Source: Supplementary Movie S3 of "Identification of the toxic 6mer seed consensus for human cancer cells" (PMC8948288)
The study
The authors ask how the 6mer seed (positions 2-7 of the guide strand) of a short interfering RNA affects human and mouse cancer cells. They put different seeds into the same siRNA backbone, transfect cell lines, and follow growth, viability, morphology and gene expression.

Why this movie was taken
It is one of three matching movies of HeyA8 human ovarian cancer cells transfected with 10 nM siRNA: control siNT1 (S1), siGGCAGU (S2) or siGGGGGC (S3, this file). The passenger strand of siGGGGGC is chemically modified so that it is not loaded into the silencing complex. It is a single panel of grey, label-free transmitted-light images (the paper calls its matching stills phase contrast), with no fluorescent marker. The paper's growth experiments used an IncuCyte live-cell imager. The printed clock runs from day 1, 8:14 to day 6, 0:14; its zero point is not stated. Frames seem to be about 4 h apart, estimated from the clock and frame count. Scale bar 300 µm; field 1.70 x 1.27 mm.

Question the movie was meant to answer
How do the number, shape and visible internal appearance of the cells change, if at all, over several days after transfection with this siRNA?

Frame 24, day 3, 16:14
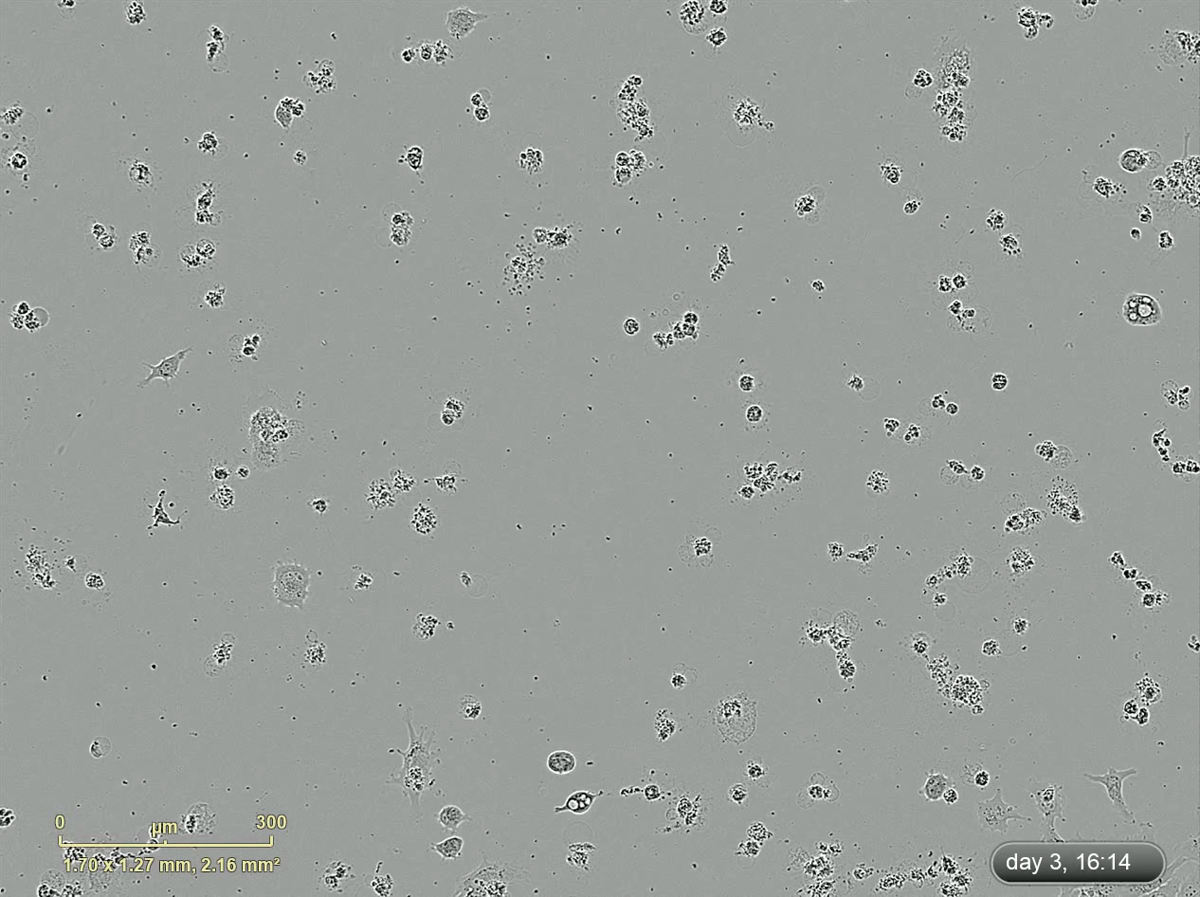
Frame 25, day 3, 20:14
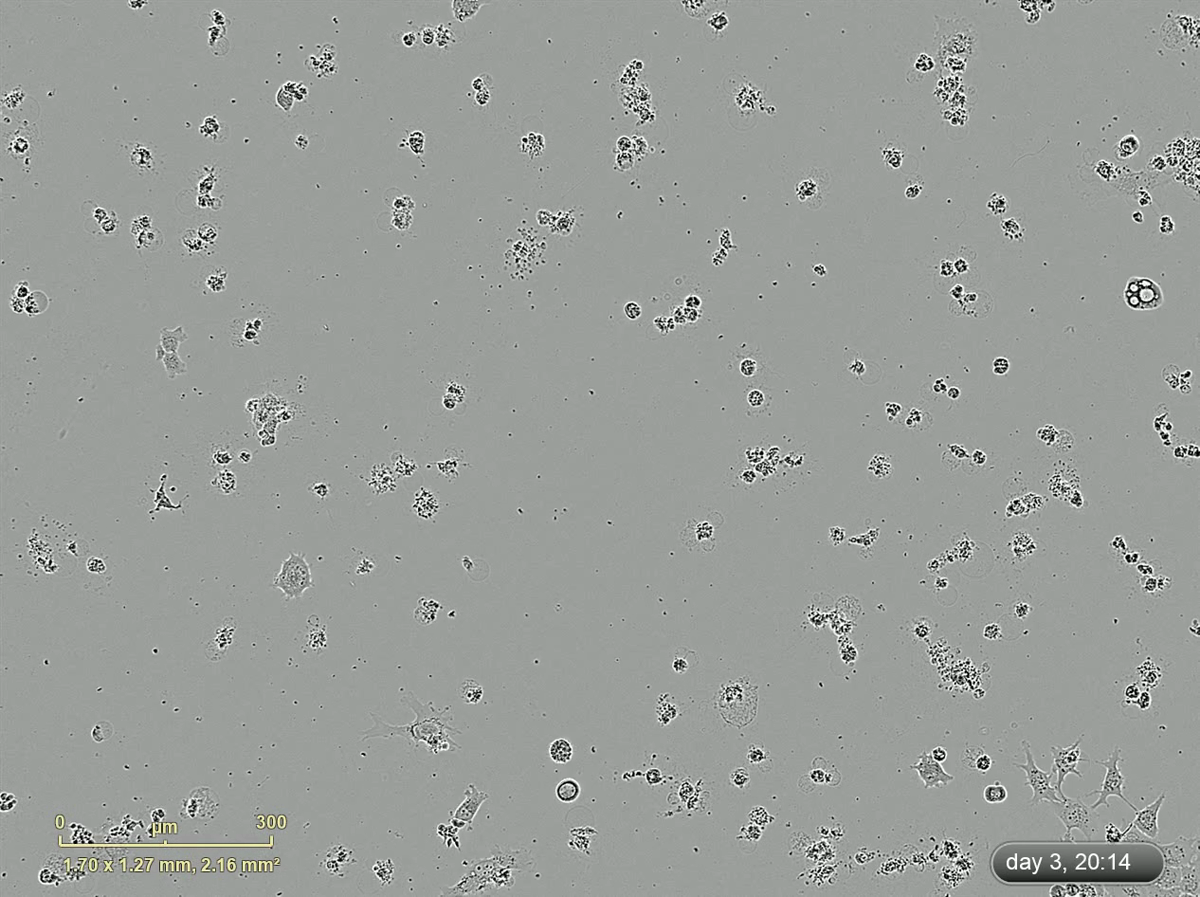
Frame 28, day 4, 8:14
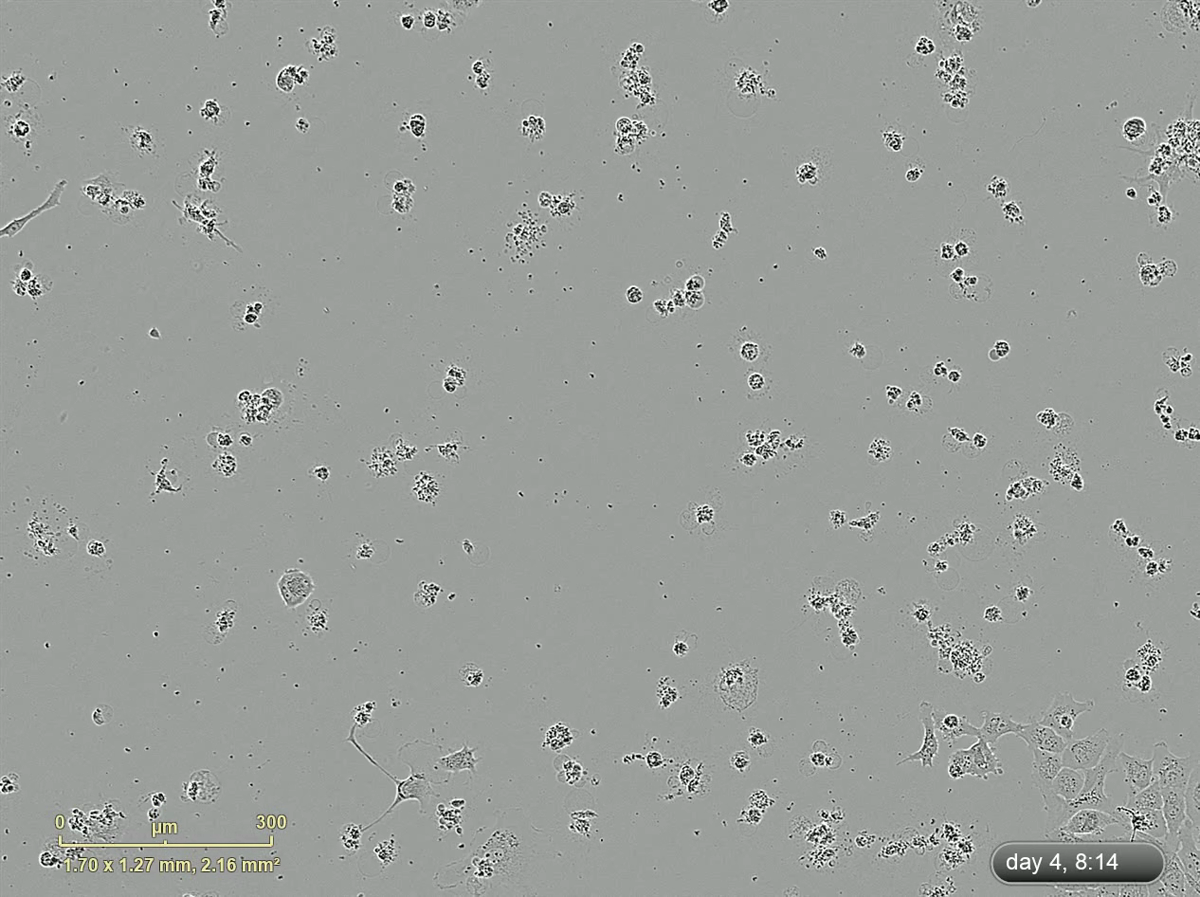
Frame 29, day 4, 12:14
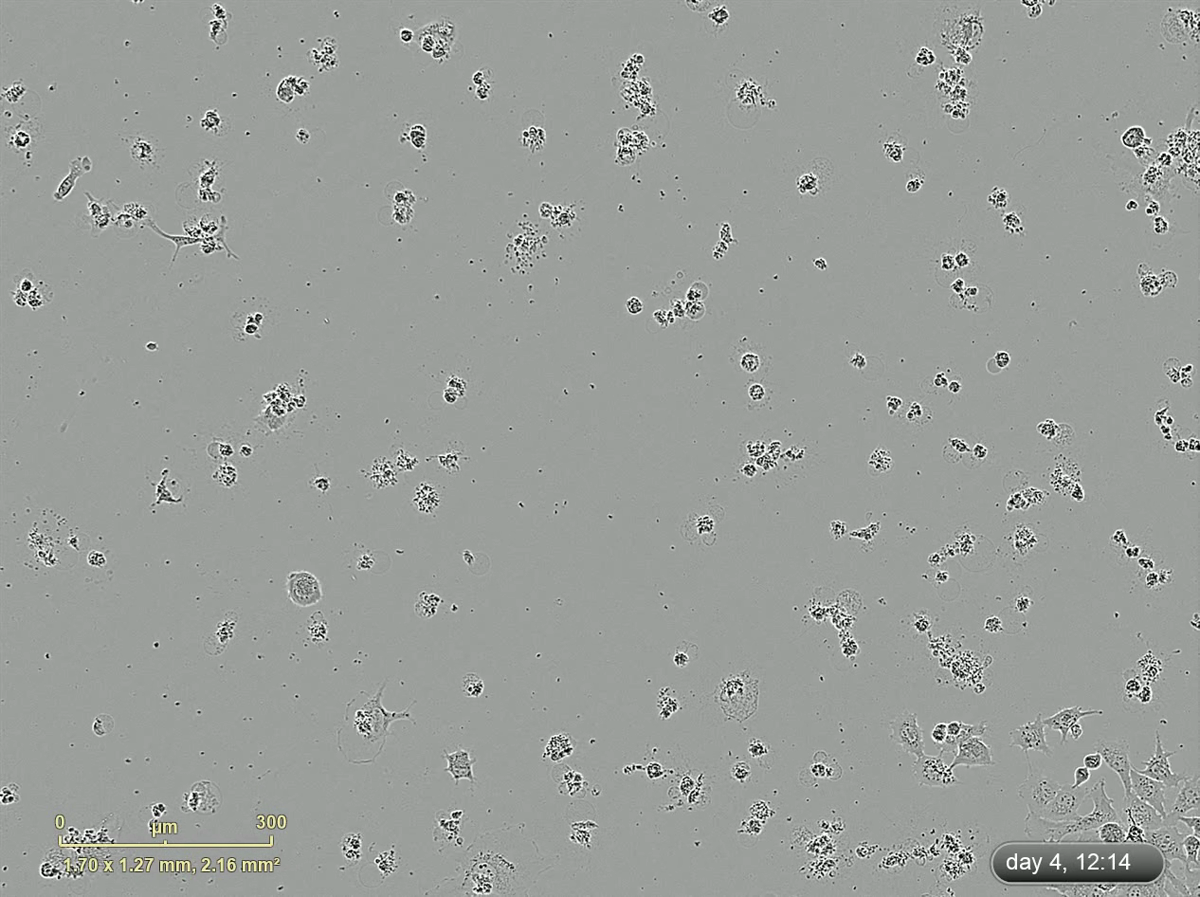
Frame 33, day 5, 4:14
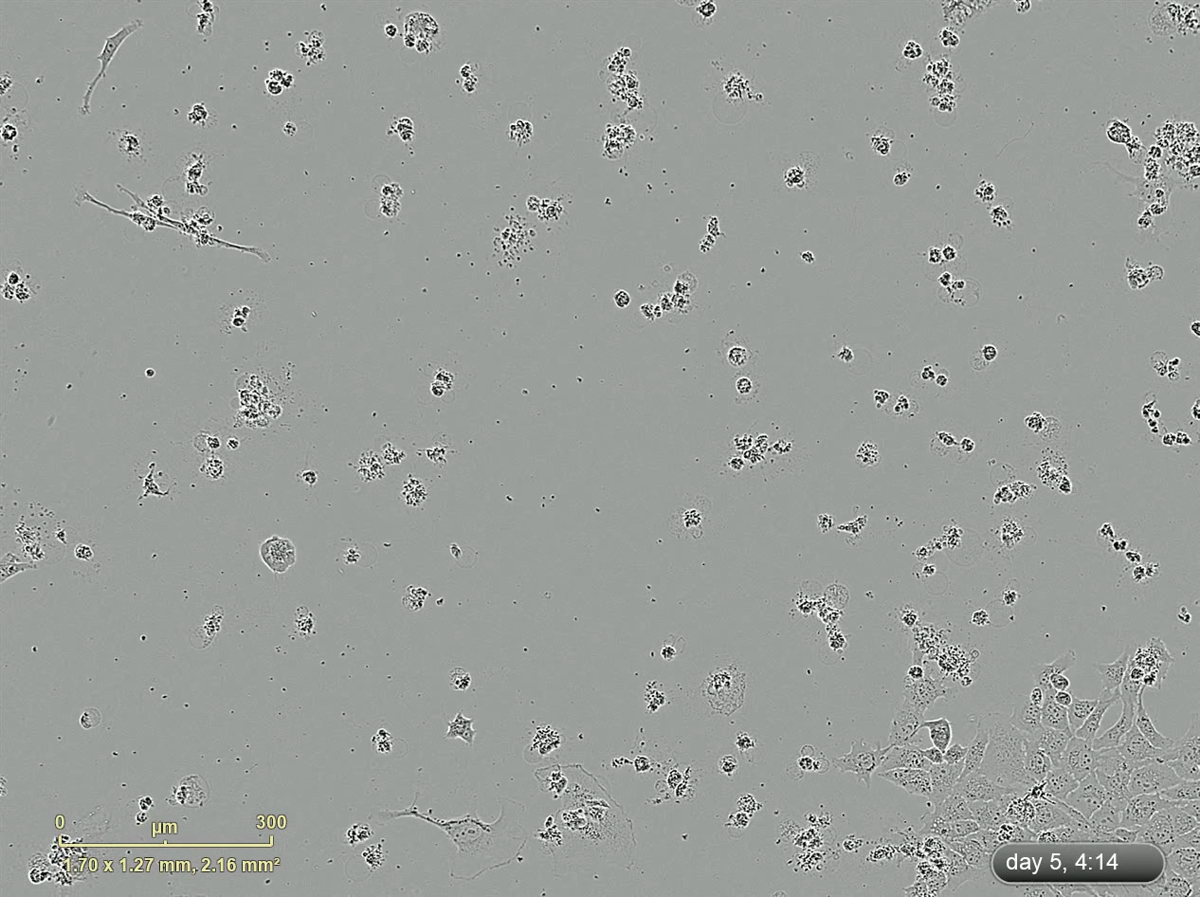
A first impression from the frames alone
The colony grows too fast for division of the visible cells alone, so the field probably catches the edge of a larger resistant population. Seen: about 3-5 flat cells in this corner at frame 24 become about twenty by frame 28, 16 h later, then several dozen by frame 33. By eye the front moves about 300 µm inward between frames 25 and 38, roughly 6 µm/h. Known: human cancer cells rarely divide faster than about once in 16-20 h, so a fourfold or larger gain in 16 h needs immigration. Inference: the centre of regrowth lies outside the field. It could be a lightly transfected patch, a tolerant clone, or cells that diluted or degraded the siRNA. Growth stimulated by signals from dying neighbours is another possibility. The 'recovery' then belongs to the well, and a confluence curve from one field would mislead.

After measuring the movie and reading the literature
Corner colony needs no unusually fast growth
A patch of cancer cells that seems to grow too fast after a toxic RNA treatment is compatible with ordinary division once the cells around the clock label are counted, and although living cells lie just outside the picture, one field cannot show whether migration adds to its growth.

What cannot be tested comes first. Births cannot be separated from border crossings in this movie: frames are 4 h apart, the clock label covers part of the colony, and neighbouring fields are not available. The question is therefore only whether the numbers demand immigration.

Most HeyA8 cells die after siGGGGGC, and one flat sheet grows from the lower-right corner. The reader saw 3-5 cells at frame 24 and about twenty at frame 28. That is right above the clock label, 4 -> 18. But 7 of the 11 marked cells at frame 24 lay beside or below the label; the whole visible corner went from 11 to 24. Frame 24 is also displaced downward by 18-28 um relative to its neighbours, but correcting for that matters little: 4 -> 16.

Over 72 h the count rose from 8 to 83, a doubling time of 21.3 h (95% 15.6-29.2). From frame 25 it rose from 16 to 83, 21.9 h. Area after frame 25 gives 20-23 h. The siNT1 control doubles in about 22 h by hand over 32 h, though unevenly (16 then 37 h), and 25-26 h by two rougher measures. The rate is thus compatible with ordinary division.

Several short-interval measurements lean the other way. An identical window gives 7 -> 17, frames 23-28 give 10 -> 24 (15.8 h), and early area doubles in 10-16 h. Expected at frame 28 are 17-22 cells, against 24 seen. The errors are wide (p about 0.27-0.29 for frames 24-28), so some inflow remains possible.

The reader's geometry is partly right. In 2 of 8 registered frames inspected, both on day 2, jitter exposes a little more of the right side and flat cells are already there; others are cut by the bottom border. A cell crosses the left edge elsewhere. So the group straddles the border, but its centre, its outside size and the cause of survival (low dose, dilution, tolerance) are untested.

The siGGCAGU movie shows no such sheet. The paper's HeyA8 curve stops near 96 h and its day-4 still shows no sheet; Fig 4 has no time-lapse. Regained growth after transient siRNA is known elsewhere (PMC3347608). What stays is one colony in one field: an ordinary caution about single fields. The demanded growth excess is mainly a partial-count artefact.

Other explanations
1. Net immigration from a larger outside population contributes materially (the reader's reading): about 20%. For: live cells outside the border by day 2 (2 of 8 frames); short-interval counts and area rise faster than expected (7 -> 17; 10 -> 24); a cell crosses the left edge elsewhere, frames 26-28. Against: 72 h growth (8 -> 83) has an ordinary doubling time; the excess is about 2-7 cells over expectation at frame 28 (24 seen, 17.1-22.4 expected), not significant. Inflow and births cannot be separated.
2. Movement of cells from behind or below the label into the open area, without crossing the border: very likely contributes to the above-label rise 4 -> 18, since 7 of 11 marked cells at frame 24 lay in the label strip. Not tracked cell by cell.
3. Growth stimulated by dying neighbours: below 5%; no faster-than-control rate is established, and no dose test exists.
4. Sheet descends only from cells seen inside the field: below 5%, since cells are cut by two borders.
5. Spreading of the same cells: below 3%; marked cells rise 16 -> 83.
6. Frame-24 stage jump as the main cause: rejected; correcting it only turns 18 into 16.

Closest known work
PMC3347608 (opened), nearest: after transient siRNA, target mRNA recovers over days 3-12, attributed to dilution by division, and KB-3-1 cells regain the control growth rate. Same: normal-rate growth after a transient siRNA effect. Differs: gene-specific siRNAs that slow division rather than kill, other lines, population averages.
PMC8948288 (source; opened): late upturns in Fig 2D; other lines, well averages.
PMC8662895 (opened): DISE review; resistance thought unlikely, yet nontoxic siRNA makes HeyA8 more resistant. No survivor colony in passages read.
PMC5655136, PMC6206098, PMC5689563 (opened): earlier DISE work in HeyA8 and other lines; no survivor colony in passages read.
PMC9612557 (abstract only): cells leaving a limited field as a time-lapse problem; different cells and purpose.
Left as new: only that one HeyA8 colony persisted to day 6 in one 10 nM siGGGGGC field; a single case with no mechanism.

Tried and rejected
Frame-24 displacement as the main cause of the jump: tested by registration and rejected (4 -> 16 instead of 4 -> 18). Automated front distance: dominated by debris, not used. Automated texture-peak counts in S3: miss the flat sheet (23 where 83 were marked); kept only for S1, where frame 1 matched the hand count (34 vs 32) and frame 9 gave 82 vs 86 by hand. Raw occupied fraction: includes debris; its bottom-border strip jumps to 0.88 at frame 24 against about 0.38 in the neighbours, not pursued. Lineage tracking: not feasible. Searches for regrowth after toxic siRNA and HeyA8 doubling time gave no direct match.

